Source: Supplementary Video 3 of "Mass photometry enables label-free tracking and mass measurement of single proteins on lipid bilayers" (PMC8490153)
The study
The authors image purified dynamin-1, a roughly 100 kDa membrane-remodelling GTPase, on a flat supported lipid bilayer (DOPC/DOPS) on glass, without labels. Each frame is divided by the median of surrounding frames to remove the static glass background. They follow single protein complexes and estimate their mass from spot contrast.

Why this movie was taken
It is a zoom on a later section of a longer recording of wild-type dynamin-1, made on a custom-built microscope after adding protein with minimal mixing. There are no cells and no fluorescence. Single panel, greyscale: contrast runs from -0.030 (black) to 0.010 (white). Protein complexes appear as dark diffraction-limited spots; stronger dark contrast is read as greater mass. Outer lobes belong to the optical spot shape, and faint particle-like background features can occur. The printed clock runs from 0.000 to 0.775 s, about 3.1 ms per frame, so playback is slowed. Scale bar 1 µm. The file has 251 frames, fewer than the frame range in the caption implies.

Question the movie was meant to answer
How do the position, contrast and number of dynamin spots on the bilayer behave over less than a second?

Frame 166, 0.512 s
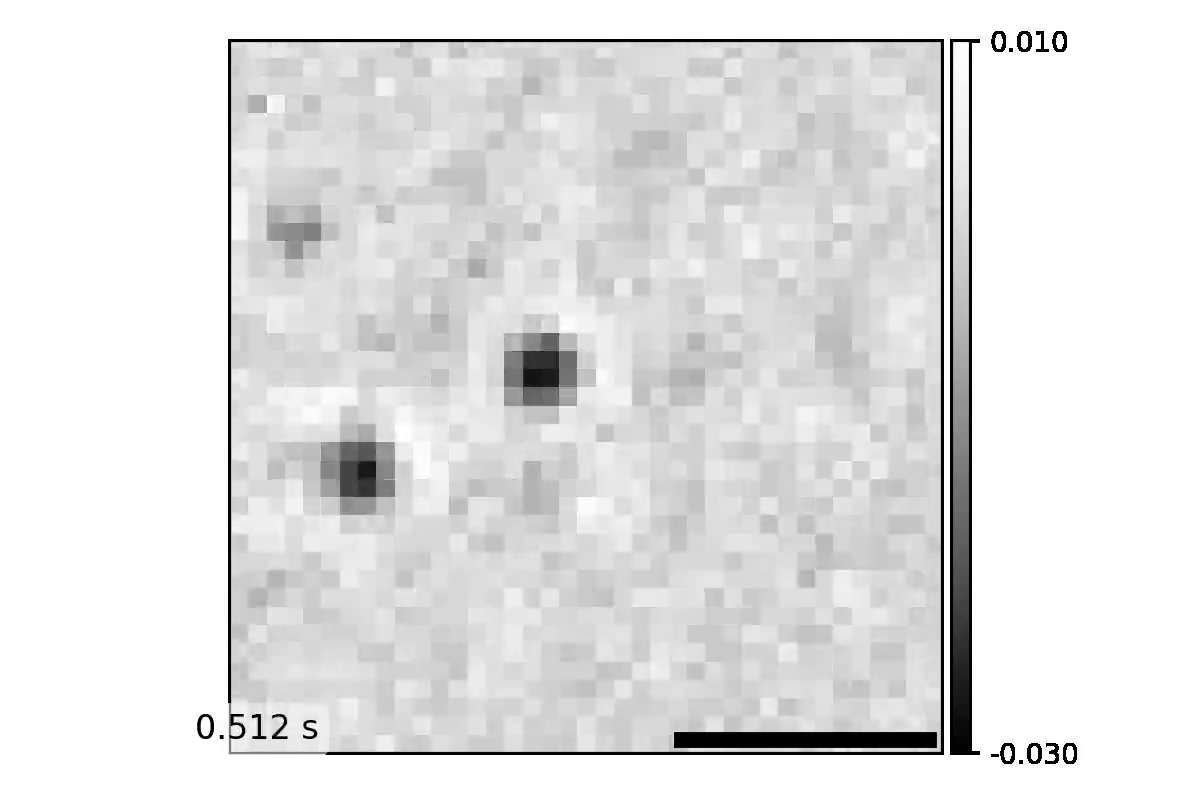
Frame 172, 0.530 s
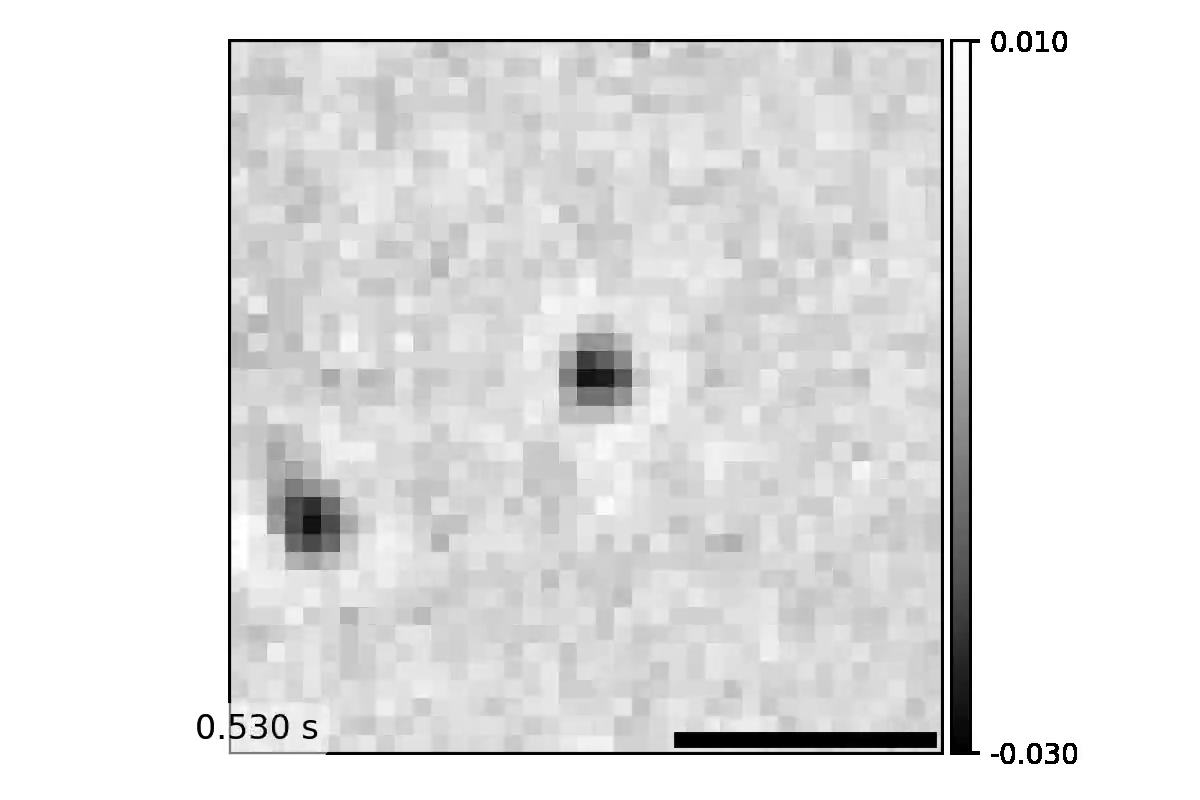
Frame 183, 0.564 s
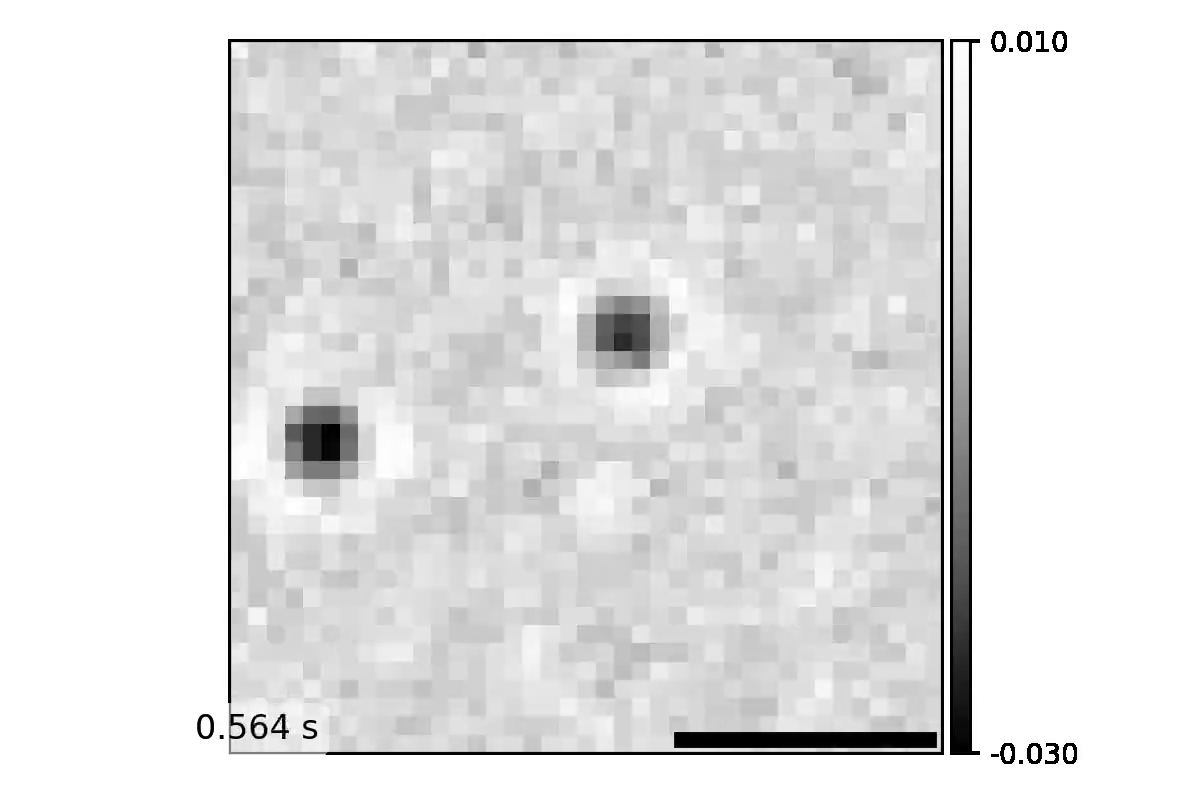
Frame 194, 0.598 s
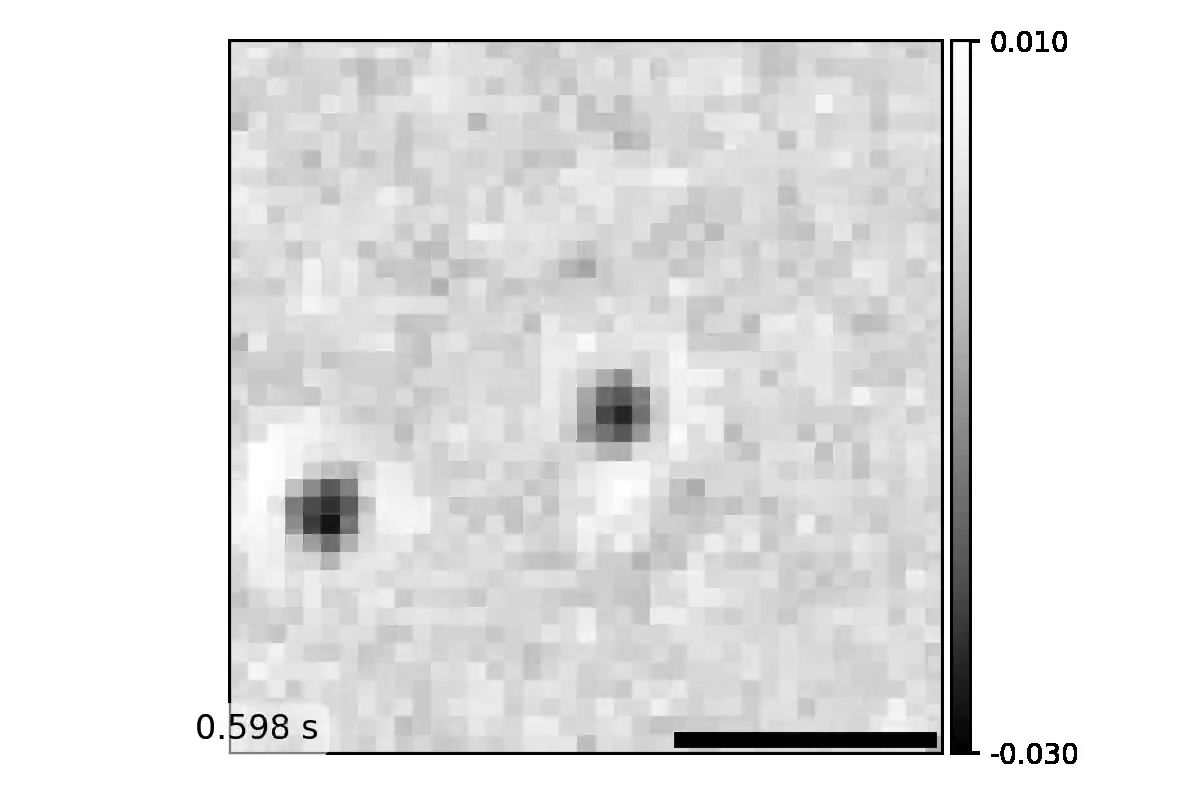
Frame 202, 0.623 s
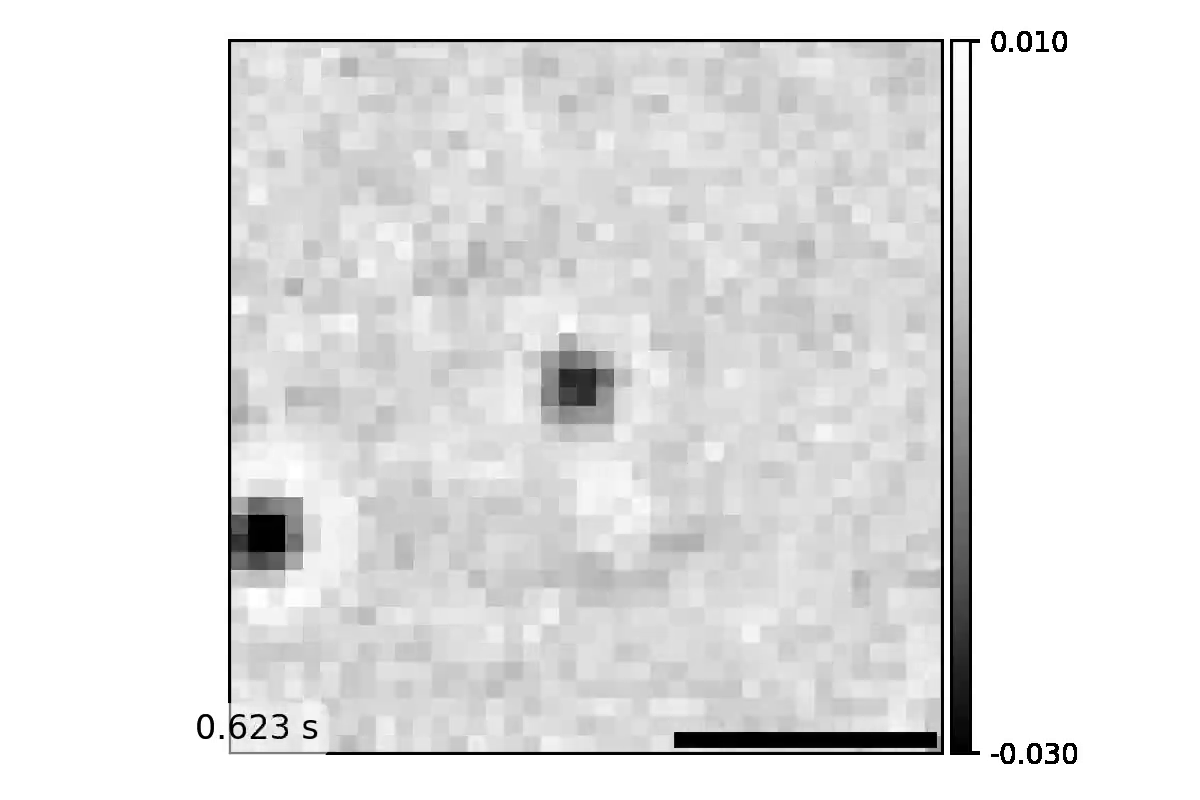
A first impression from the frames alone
A ghost of the inner complex marks its stall site before it gets there, so its disappearance is probably long immobilisation. Seen: a weak fixed bright patch is present by frame 151, becomes conspicuous by frame 208 as the inner complex reaches it, and the complex fades at that place over frames 209-211. A faint dark flank lies beside the patch in frames 166-179, as an inverted ring would. Afterwards only a weak dark trace remains. Established: a median of surrounding frames absorbs an object present for about half the window. For a complex that arrives and stays, a symmetric window predicts a growing reversed spot before arrival, near-complete cancellation at arrival, and a fading residual later. Inference: the observed order matches all three stages, so a standard tracker would wrongly count this stall as unbinding. The reversed spot also gives a handle on the stall: its lead time estimates the half-window.

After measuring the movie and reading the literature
A vanishing protein spot had probably stopped moving
In one event, a dynamin complex that vanishes from the movie very probably did not leave the membrane but got stuck for at least about a third of a second, and the background correction, which looks both back and ahead in time, erased it and printed a bright 'ghost' at the spot before it arrived.

The decisive test, raw frames with a background taken only from the past, could not be run, and the simulation leaves the early ghost too faint. What follows rests on one event.

After the large dynamin assembly splits, the inner product wanders and then vanishes at frames 209-211. A viewer would call this unbinding. Yet a bright spot sits at the vanishing point beforehand. It is absent in frames 61-110, appears around 116-125 and brightens to frame 207. When the complex reaches it, the spot turns into a faint dark one of ordinary particle shape, in the same place to well under a pixel, and fades slowly. Of five interior track ends where this could be measured, only this one has such a ghost.

The Methods explain the link: each frame is divided by the median of the 100 frames either side. A particle fixed from frame 210 enters that window at 110, fills half of it on arrival, and is then removed as if it were glass. Simulating a complex that stays reproduces the last rise, the flip and the residual; one that unbinds gives neither. Departure by frame 308 would bring a full-strength spot back into view; presence to at least 338 fits best, whatever earlier occupancy I assumed. The stall therefore lasts at least about 0.30 s, probably about 0.4 s, nearly without motion.

A second complex could have landed there instead. Uniform landings make that about 5 in 10,000, more if the site is sticky, and a much lighter lander gives too weak a ghost.

Against the reading: the early ghost is two to five times brighter than simulated. A weak earlier occupant helps, but one strong enough predicts a dark trace in frames 61-110 that is larger than seen. The dark flank is one-sided and probably partly the parent's ring. No clear repeat appeared in three other movies, two of them sparsely sampled and one crowded.

The principle is known. The source paper warns about slow particles and filters regions it links to immobile ones; the MinDE paper says the median works only if molecules rarely occupy a site. Fig. 2e ends before this event. New is a worked case, and a possible check on whether a track end is unbinding or sticking. Its effect on published residence times is untested, and the cause of sticking, perhaps a bilayer defect, is a guess.

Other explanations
A. True unbinding at 211 with an unrelated bright feature: about 0.03. Simulated unbinding gives no patch above about 2 and no residual, and 4 of 4 other measurable track ends lack a ghost. B. The complex unbinds and a different one lands and sticks: about 0.03. It must land within a frame or two and under a pixel of the track end; with 6 interior track starts per movie the chance is about 5e-4 for uniform landings, higher if the site is sticky. Arrival at 206 or 214-221 gives a wrong time course. Quarter mass gives 4.8 and half mass 6.4 vs 9.8 observed. C. Static background, drift or passing particles as the whole cause: about 0.01; none would flip sign with the spot's own shape on arrival, but they may add early brightness and the flank. D. Slow confined diffusion: about 0.01; disfavoured by the jitter simulation. E. Compression or repeated frames: none at the event.

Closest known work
Nearest: PMC8490154, mass-sensitive tracking of MinDE (opened). Same: moving centred median; states it is a good background if molecules 'only occasionally cross' a location, and that the window must let particles travel far enough, tested by simulation. Differs: the passages read do not describe a reversed spot before a stall or a stall mistaken for unbinding; its supplementary discussion was not available. PMC8490153 (opened): same data, same filter, warns about slow and immobile particles; not this event. PMC13736520 (abstract only): deliberately tethered molecules. Searches for median self-subtraction, ghosts and dynamin pinning found nothing closer. Left as new: one worked event, and reading arrival time and minimum stall length from the ghost and residual.

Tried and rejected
First screen of the other movies was swamped by large slow particles. The masked screen gave Video 1 98 hits vs 133 in its shifted null, Video 2 39 vs 21, Video 4 0 vs 0; the excess in Video 2 includes hits around one very large slow particle. In the main movie the null also gave one hit (1.6 vs 1.9e-3 at full sampling), so the screen alone is not the evidence. Video 2 frame 349 candidate rejected. Parent's faint outer ring as cause of the early excess: barely changes the site. Earlier occupants of the site: partial help only; a full-strength one in 90-117 predicts about +20 in 181-207, rejected. Noise 1.5x fits worse. Reader's onset at 151 is too late.

